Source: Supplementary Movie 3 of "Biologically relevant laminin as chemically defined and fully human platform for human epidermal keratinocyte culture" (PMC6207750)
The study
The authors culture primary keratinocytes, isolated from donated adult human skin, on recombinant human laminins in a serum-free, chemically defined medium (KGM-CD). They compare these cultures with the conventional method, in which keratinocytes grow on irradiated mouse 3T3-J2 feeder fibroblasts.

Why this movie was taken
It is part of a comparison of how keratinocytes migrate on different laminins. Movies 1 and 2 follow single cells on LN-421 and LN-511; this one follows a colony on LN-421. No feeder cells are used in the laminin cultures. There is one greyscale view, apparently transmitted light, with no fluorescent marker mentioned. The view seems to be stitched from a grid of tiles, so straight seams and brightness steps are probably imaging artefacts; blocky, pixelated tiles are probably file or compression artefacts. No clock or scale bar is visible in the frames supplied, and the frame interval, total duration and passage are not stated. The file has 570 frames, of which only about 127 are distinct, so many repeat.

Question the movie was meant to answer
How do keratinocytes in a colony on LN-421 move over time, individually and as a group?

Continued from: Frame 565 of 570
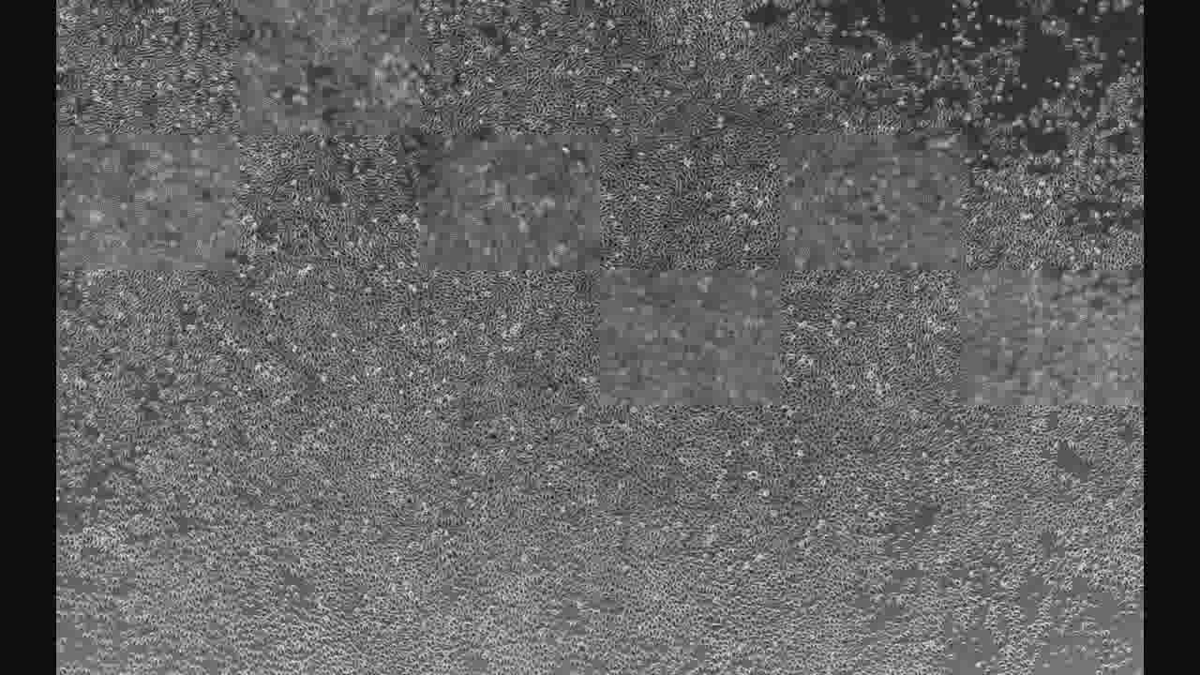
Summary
Adult human keratinocytes spread across LN-421 by crawling, probably through integrin-based adhesions and lamellipodia too small to resolve here, while neighbour contacts form and break. At frame 1 the colony is a packed core with a compact lower right edge and a loose left flank; the core already drifts outward in loose streams. By frame 145 cells have largely filled the sparse patch inside that flank, while others disperse outward. Between frames 217 and 321 outriders move ahead and denser groups fill in behind them, though new gaps open. Around frame 363 the flanks outrun their infill and become porous. By frame 435 the right fringe thickens, and the compact edge has been absorbed by cells that gathered beside it from about frame 145 onward. By frame 565 cells cover about 94% of the view, up from about 44%, with small pockets and a thinly occupied upper right area. Packed cells still stream outward then. Crawling, crowding and division probably all contribute, but single divisions are unresolved and the real elapsed time is unknown.

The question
The movie answers the group part well and the individual part poorly. As a group, the colony expands in most directions without one smooth front: outriders scatter, clusters follow, and the packed population fills in. Within that population, cells move outward in coordinated streams, clearest in frames 1–37 and after about frame 337, at roughly a third to two-thirds of a cell spacing per successive image. Cells ten to twenty spacings apart tend to share a direction late on. Gaps nevertheless reopen within packed areas, so this coordination does not require a sealed sheet. Individual movement is shown only indirectly, by dispersed cells advancing past stationary marks around frames 273–363 and by shifting gaps. Only about 96 images differ genuinely, and compression prevents tracking, so single-cell persistence and neighbour exchange cannot be measured. No colony on another laminin was filmed, so the behaviour cannot be attributed specifically to LN-421.

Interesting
First, cover more than doubles while packed cells keep a broadly similar spacing, and resolved cells increase by at least half even though some leave the view. Cell number has therefore very probably risen by division. The study's single-cell movie on LN-421 shows cells rounding up and splitting, two founders giving at least six cells. Nuclear counts with EdU labelling would measure the contribution here.

Second, those founders stay within about one body length of their starting place, whereas cells in the LN-511 single-cell movie cross and leave the field. Outward travel in the LN-421 colony may therefore depend on neighbours, crowding or matrix the cells make themselves; keratinocytes deposit LN-332 in culture (PMC3341393). This is a guess from few cells and unstated time scales. Plating at graded densities, with mitosis or LN-332 blocked, would test it.

Third, gaps open within packed, streaming territory and later close. Outward traction may separate weakly joined neighbours, but local death or detachment could look similar. That gaps reopen is clear; the cause is uncertain. Labelled nuclei, a death dye and traction microscopy, with E-cadherin perturbation, could distinguish these.

